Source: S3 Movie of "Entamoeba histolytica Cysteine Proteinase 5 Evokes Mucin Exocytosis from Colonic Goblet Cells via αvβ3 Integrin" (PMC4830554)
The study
The authors place the intestinal parasite E. histolytica on LS174T cells, a human colonic adenocarcinoma line with goblet-cell character that makes MUC2 mucin, and test which parasite factors and host kinases are involved in mucin secretion.

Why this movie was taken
It belongs to a set of live confocal movies following the kinase PKCδ tagged with EGFP in host cells. Here the cells were transfected with a dominant negative form (pEGFP-PKCδ-K376R, mutated in the ATP-binding site), and live wild-type E. histolytica were added 24 h later. Green is the EGFP-tagged mutant kinase; only transfected host cells show it. White is CellMask Red, pseudocoloured, used to label the amoebae. Single panel; 208 frames. The printed clock runs from 0 to 11 min 46.6 s, about 3.4 s per frame on average. Scale bar 14 µm.

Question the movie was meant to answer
Where in the host cell is the mutant kinase, and does its distribution change or stay the same while wild-type amoebae are present?

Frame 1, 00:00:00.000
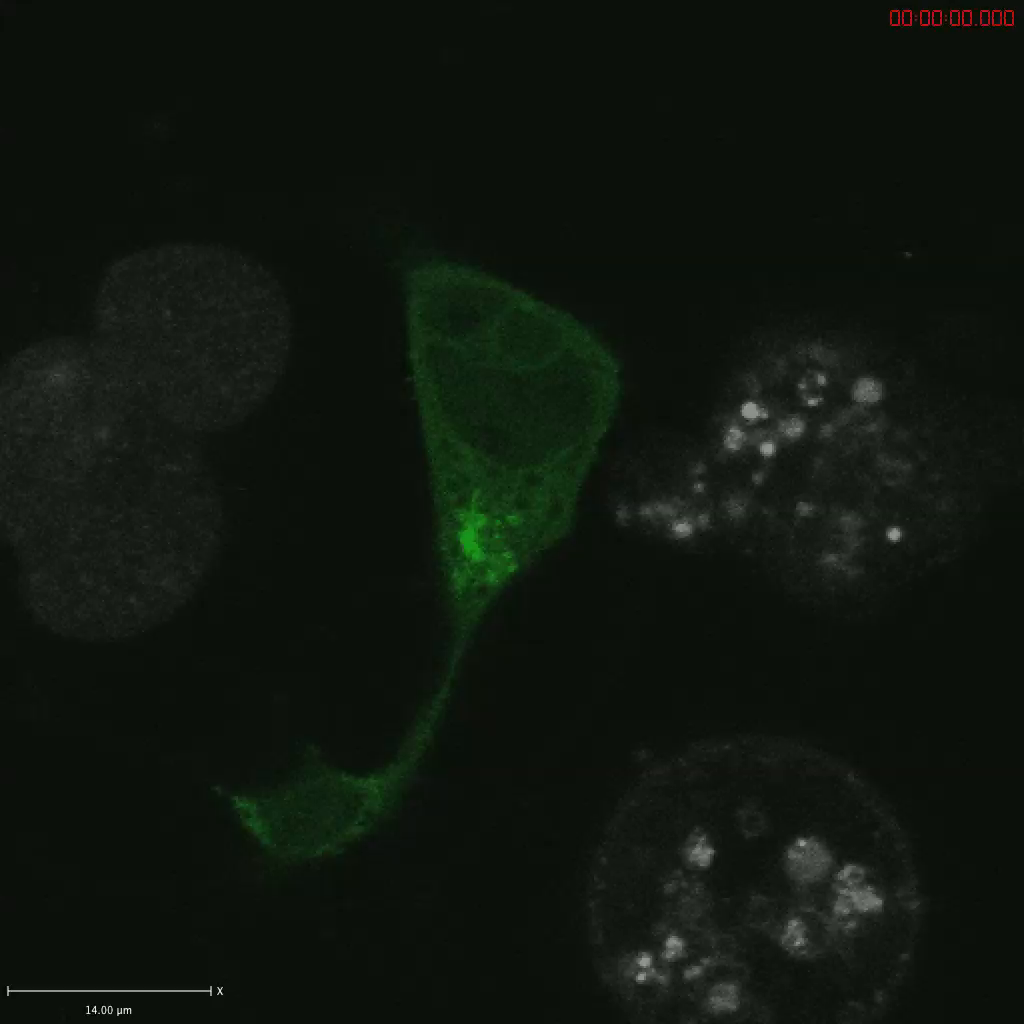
Mucus-secreting LS174T cells store MUC2 in granules and release it by regulated exocytosis. In many cells, diacylglycerol made at a membrane recruits PKCδ from the cytosol through its C1 domain, and the kinase then phosphorylates targets there. K376R disables ATP binding, so this mutant should not phosphorylate, but its lipid-binding domain is unaltered and relocation remains possible in principle. The movie tests whether live amoebae shift it.

At the start, the main transfected cell holds the mutant kinase through its cytoplasm, with the strongest pool, nearly four times the cytoplasm, in a compact patch beside the nucleus, probably Golgi or nearby membranes. The large dark area is probably the nucleus, largely excluding the kinase; the smaller bodies beyond it are about as dark, so they may be separately sectioned nuclear lobes, vacuoles or mucin stores. The cell edge is no brighter than the cytoplasm behind it. A thin process runs to a flattened end, apparently part of the same cell, whose margin does carry more kinase than its interior.

Two amoebae carry CellMask in many vesicles, consistent with endocytosis of membrane dye. One extends a lobe to about 2 µm from the host cell, without visible contact in this plane; the other is rounded. The close-up shows faint, evenly stained, vesicle-free rounded bodies, probably the clear lobes of another amoeba, although untransfected host cells cannot be excluded from one frame.

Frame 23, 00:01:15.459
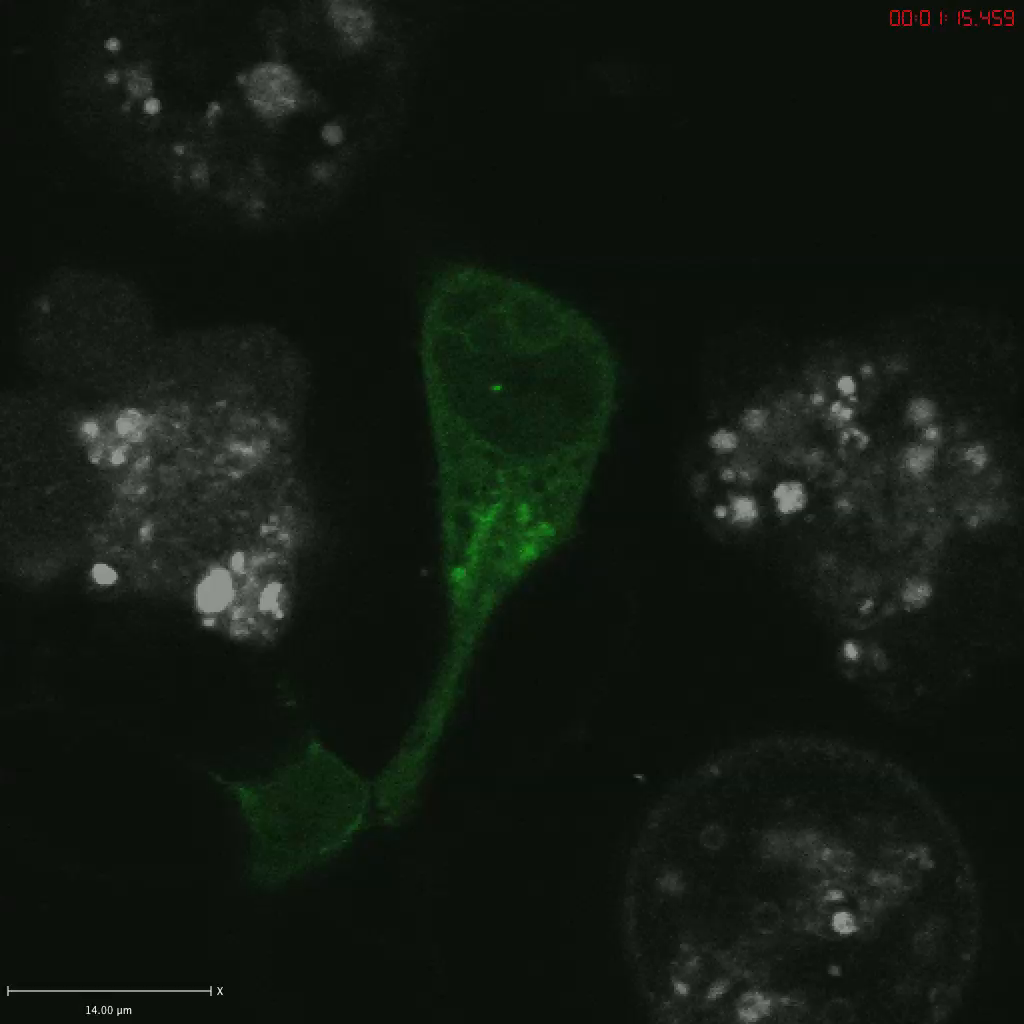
The amoebae are crawling actively, but the mutant kinase shows no clear move to the host plasma membrane. The faint bodies are lobes of a living amoeba: CellMask-filled vesicles appear at their base, then spread through the lobes within about a minute. This fits clear lobes, either pressure-driven blebs or actin-driven pseudopods, forming first and granular endoplasm streaming in under cortical contraction, though some vesicles may have risen into the plane. The amoeba on the opposite side withdraws its host-facing lobe, widening its gap from about 2 to 5 µm, and extends another elsewhere, and a further amoeba enters the field. None visibly touches the host cell here.

In the host, the juxtanuclear kinase pool now appears as several patches, and a small bright spot appears within the nuclear area by about 0:50 and persists. Membrane remodelling is possible, but the altered cell outline suggests a focus shift too. A dark cleft now separates the process from the flattened end, so these may be two abutting transfected cells.

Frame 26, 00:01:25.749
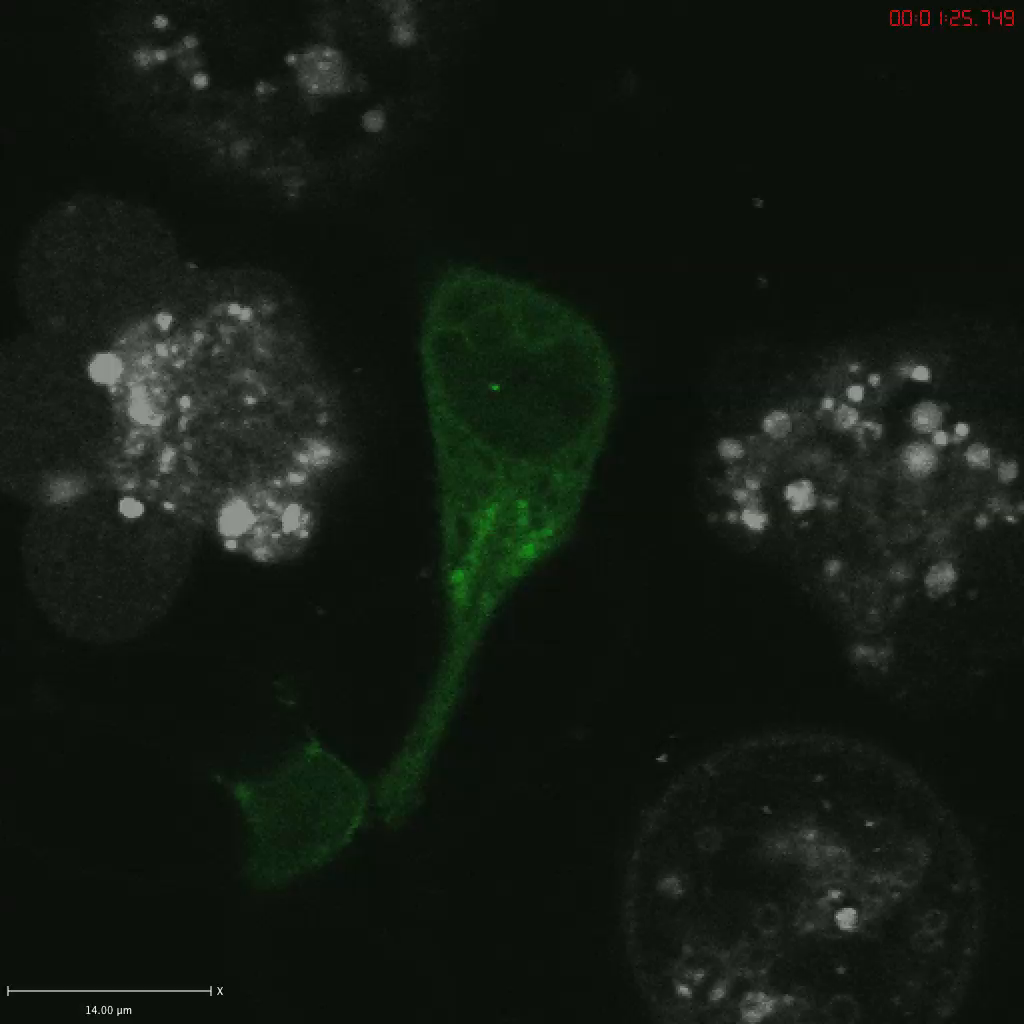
The amoeba facing the host cell's nuclear end is shifting its body by fast, pressure-driven lobe formation. Within about 10 s a rounded, vesicle-free lobe roughly 12 µm across swells from its underside, while the earlier clear lobe persists and becomes rounder. Such smooth, granule-free swelling suggests blebbing, in which contraction drives fluid cytoplasm out where membrane has probably parted from the cortex, though part of the lobe may have entered the plane from above or below. The CellMask-filled vesicles move about 5 µm together, away from the new lobe, so endoplasm and body are advancing in another direction. The densely packed vesicle knob travels with them and may be a uroid, the contractile rear. This amoeba's flank nears the host but still shows no contact.

The mutant kinase keeps its pattern: juxtanuclear patches, nuclear spot, and an edge no brighter than the cytoplasm. The host outline barely changes, making this stability more convincing than before, but it only tests the response to nearby amoebae.

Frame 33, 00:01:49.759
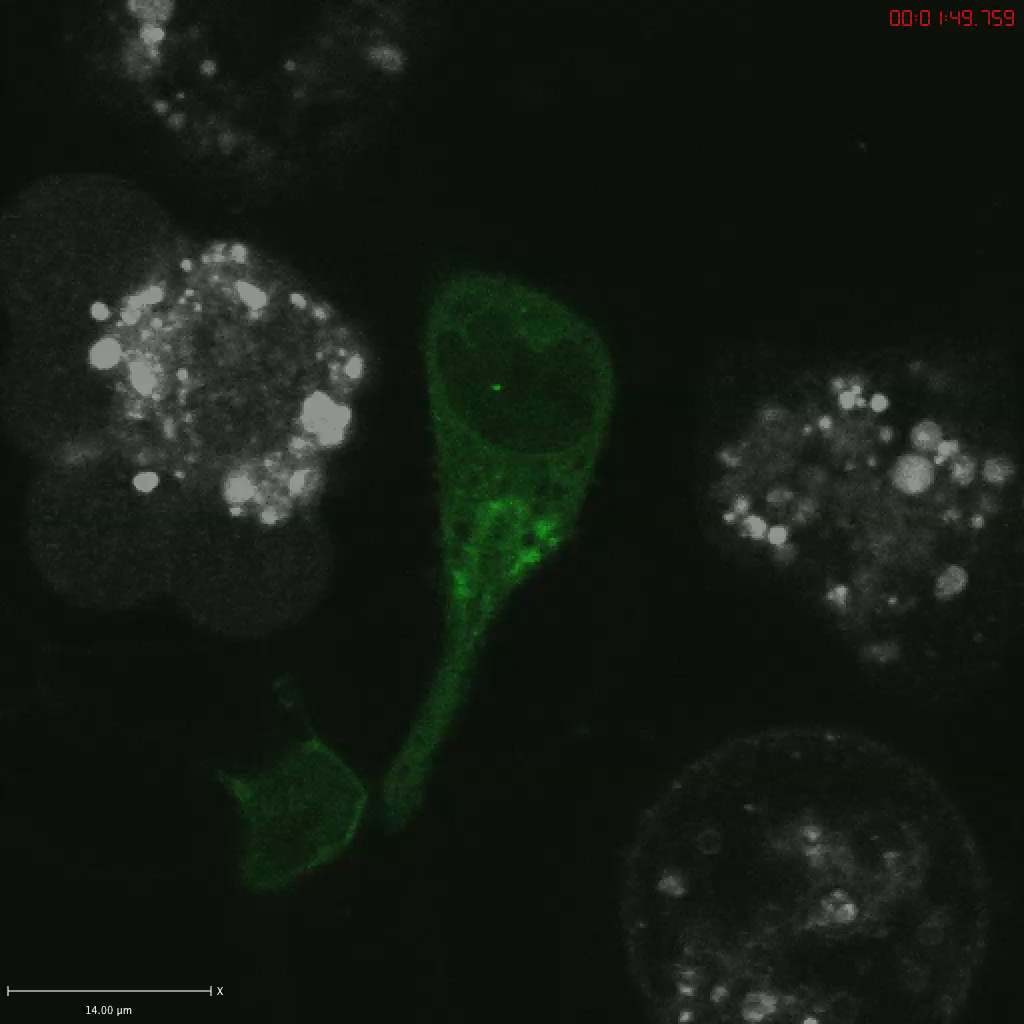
The amoeba beside the host cell's nuclear end keeps inflating clear lobes while its granular endoplasm flows toward the host. Its far-side lobe enlarges gradually, and another vesicle-free lobe, about 11 µm across, bulges beside the vesicle-packed knob within the last several seconds. Such abrupt swelling again fits pressure-driven blebbing, though entry from another plane could contribute. CellMask vesicles fill the formerly clear margins on the host-facing and upper flanks but not these new lobes, so clear lobes need not predict where endoplasm streams next. The new bleb beside the knob also weakens its reading as a uroid. A large vesicle mass on the host-facing flank may reflect clustering, fusion or movement into focus. The amoeba narrows the gap to about 4 µm, still without visible contact.

The mutant kinase remains in juxtanuclear patches and the nuclear spot, with no membrane recruitment evident. One of the smaller dark bodies beyond the nucleus now opens into it and is just as dark, so these bodies are probably lobes of one nucleus cut at a slowly changing height. Other small dark bodies among the patches are clearer, perhaps vacuoles or mucin stores.

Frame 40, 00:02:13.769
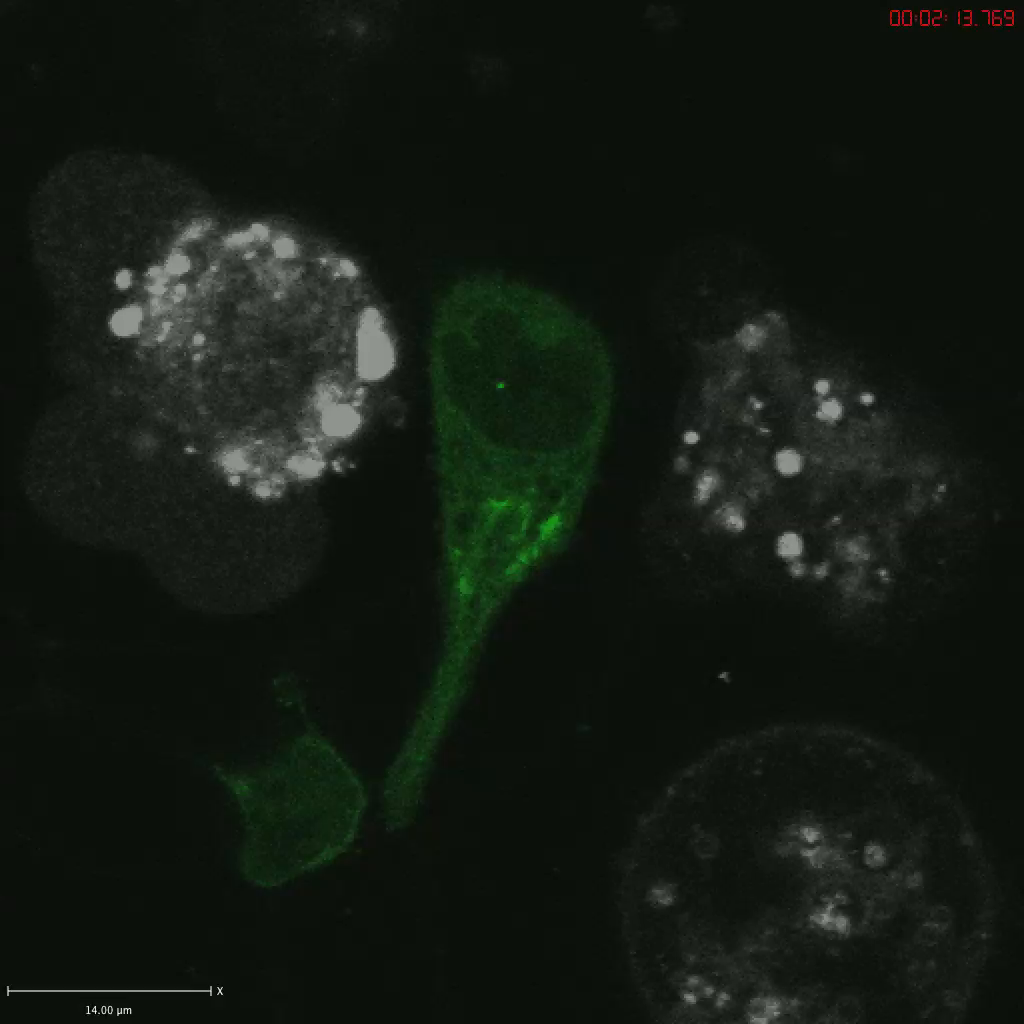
The amoeba beside the host's nuclear end advances with its granular endoplasm leading and its clear lobes trailing. It narrows the gap to about 2.5 µm, partly in a step of roughly 2 µm over the last 3.4 s, while the host stays put. The lobes travel with the body and remain almost vesicle-free, so these large blebs are not where it is heading. Contraction elsewhere in the cortex probably drives the flow.

On its host-facing flank, a small CellMask vesicle becomes an elongated body about 5 µm long within some 15 s. Fusion with neighbours could explain this, but so could rising into focus, since another bright vesicle fades from the plane meanwhile. The opposite amoeba also rearranges, extending faint clear lobes, one toward the host. The amoeba at the top leaves the plane in the final step.

The mutant kinase still shows no enrichment at the membrane facing either amoeba. Its juxtanuclear patches shift slightly in shape, perhaps through membrane movement or focus. Without visible contact, this remains a test of proximity.

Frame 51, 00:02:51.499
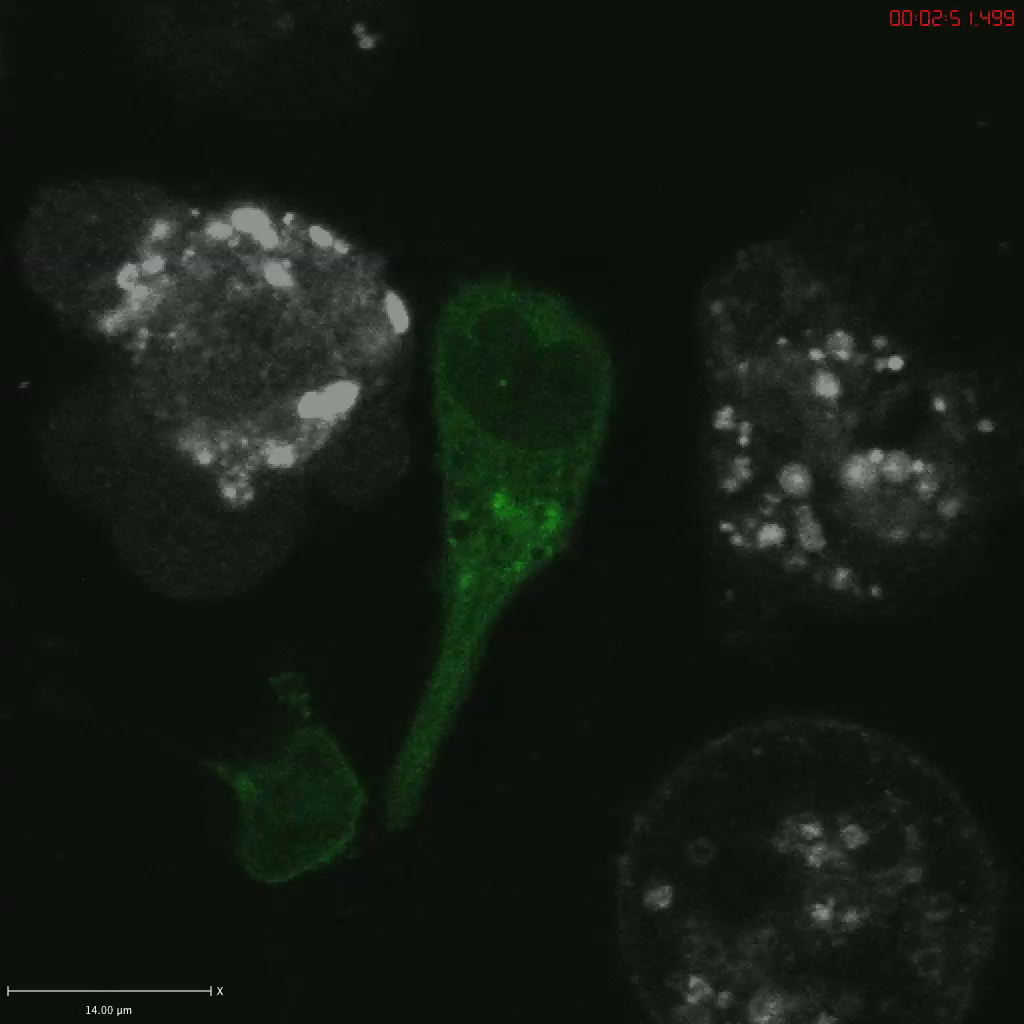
The amoeba beside the host's nuclear end pauses, then reorganises in a burst. For about 30 s its body barely advances while the large CellMask compartment on its leading flank swells into a point about 1.5 µm from the host. In the last 7 s that compartment narrows, vesicles below it merge or cluster into an elongated mass, and a clear lobe several micrometres wide bulges from the host-facing flank. Slow pressure build-up and sudden blebbing would fit. This lobe corrects my earlier note: clear blebs are not confined to the trailing side. Contact is still not visible. The opposite amoeba contracts, drawing its host-facing edge back about 4 µm, then spreads granular endoplasm again behind a new clear lobe.

In the host, the juxtanuclear kinase patches turn from streaks to rounder clumps around sharper dark bodies, possibly vacuoles or mucin stores. The steady outline allows real organelle movement, but the dimming nuclear spot hints at focus drift. The mutant kinase still does not gather at the membrane nearest the amoeba.

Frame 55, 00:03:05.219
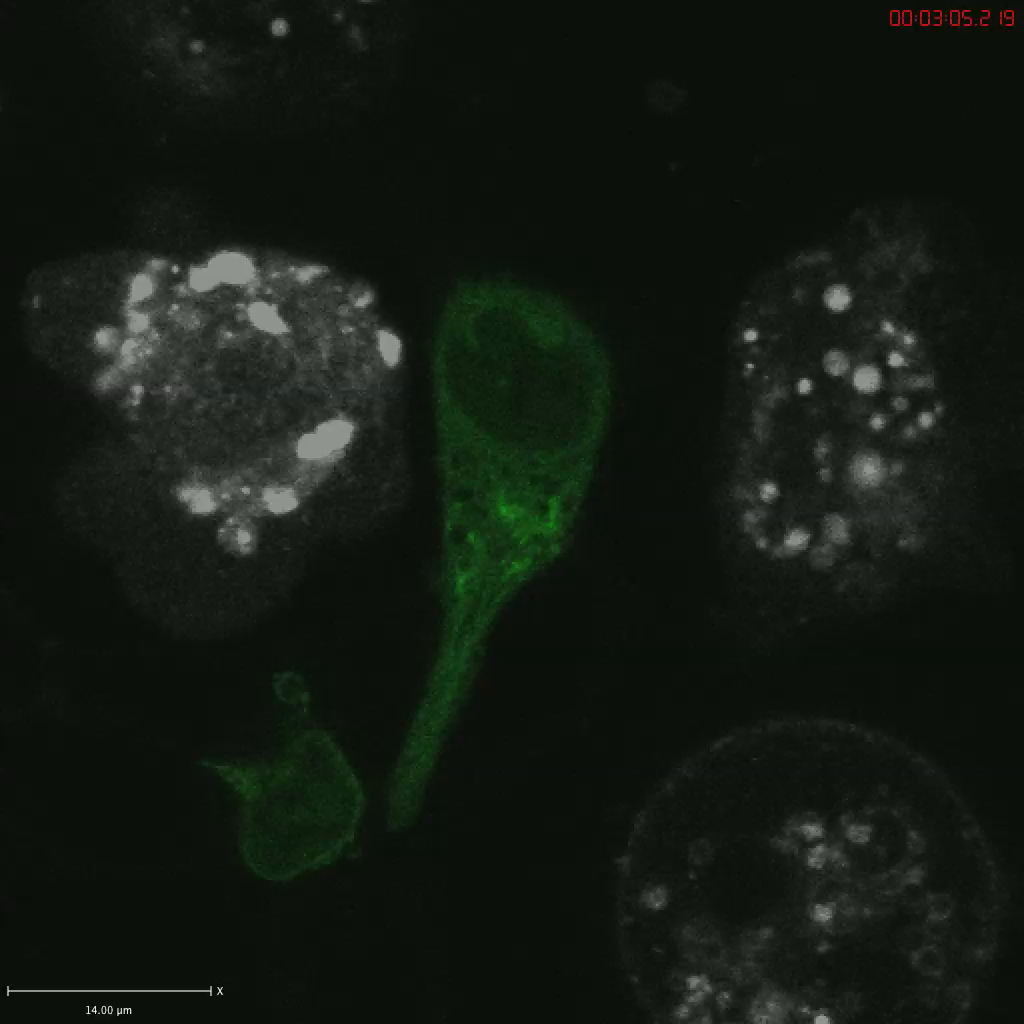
The amoeba beside the host's nuclear end changes course. After about 7 s of near stillness, vesicles, knob and underside lobe all shift some 3 µm along the host's flank in the next 7 s, toward its thin process. This pause-and-surge fits cortical tension building, then driving cytoplasm into a lobe already formed. It corrects my earlier note: the large underside lobe was trailing then but leads now, so front and rear are interchangeable, and the knob beside it is probably not a uroid. The gap stays near 2 µm, without visible contact.

The opposite amoeba withdraws its host-facing edge nearly 2 µm, and its vesicles redistribute as its far-side bulge shrinks, though its vesicles may also be changing plane.

In the host, the juxtanuclear kinase pool looks more net-like and the nuclear spot disappears. A granular projection on the flattened neighbour now resolves as a kinase-rimmed ring, perhaps a small bleb. Focus drift could explain all three. The mutant kinase still shows no enrichment on the membrane facing either amoeba.

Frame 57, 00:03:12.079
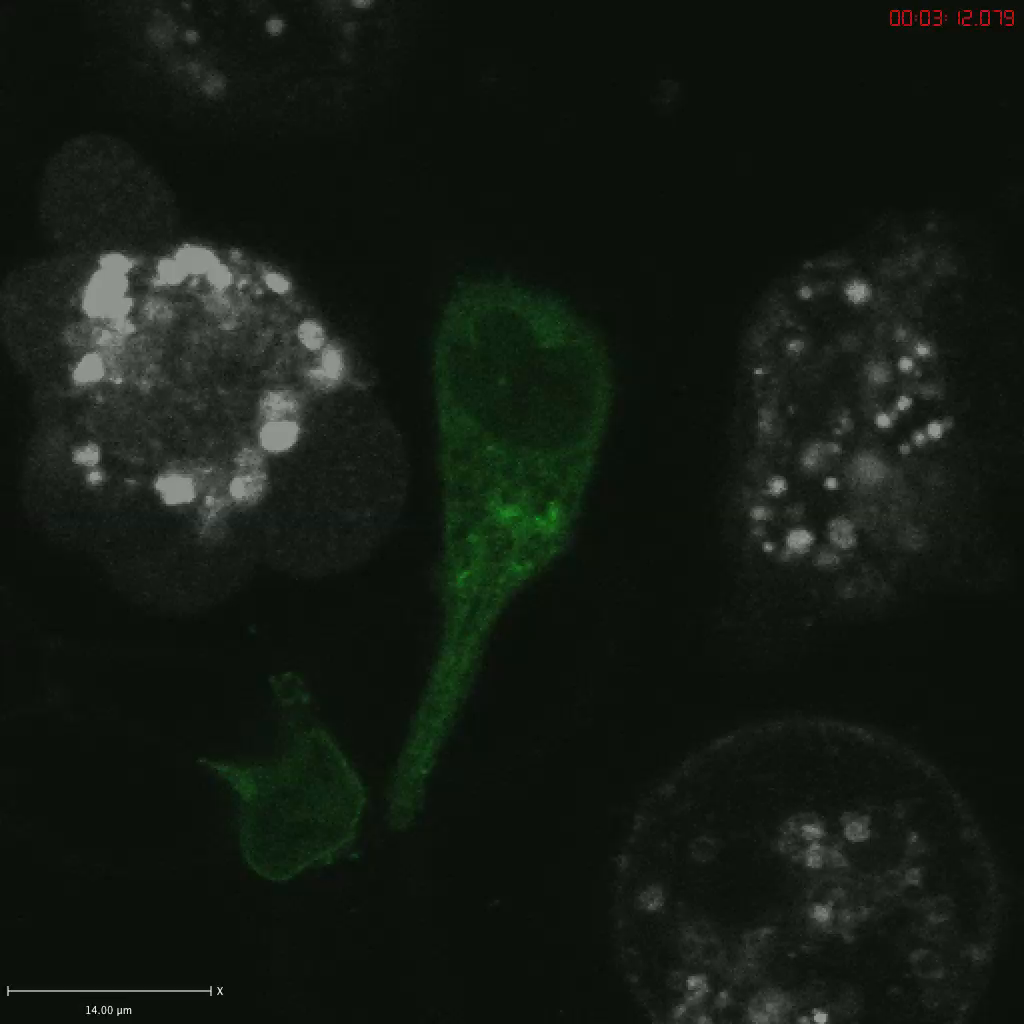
The amoeba beside the host's nuclear end reverses, so its surge toward the thin process was brief. Its granular core draws back 2–4 µm from the host while two clear lobes swell at once. A vesicle-free lobe on its upper side reaches about 8 µm across in 3.4 s, and the host-facing lobe gains as much area in the same burst, growing to about 12 µm long. Both then slow. This fits fast pressure-driven blebbing that slows as pressure falls or cortex re-forms, though part may have entered the plane. The gap stays near 2 µm, because the core retreats as the lobe bulges, and the underside lobe shrinks by about a tenth. Cytoplasm is probably being shared among competing blebs.

A CellMask mass on the host-facing flank enlarges, then resolves into two bodies within 3.4 s. Transient clustering or focus therefore explains it better than stable fusion, and makes my earlier merging reading less secure.

In the host, the mutant kinase's nuclear spot reappears faintly, so its loss was probably focus drift. The juxtanuclear net persists, and the kinase still does not gather at the nearest membrane. Contact is still not visible.

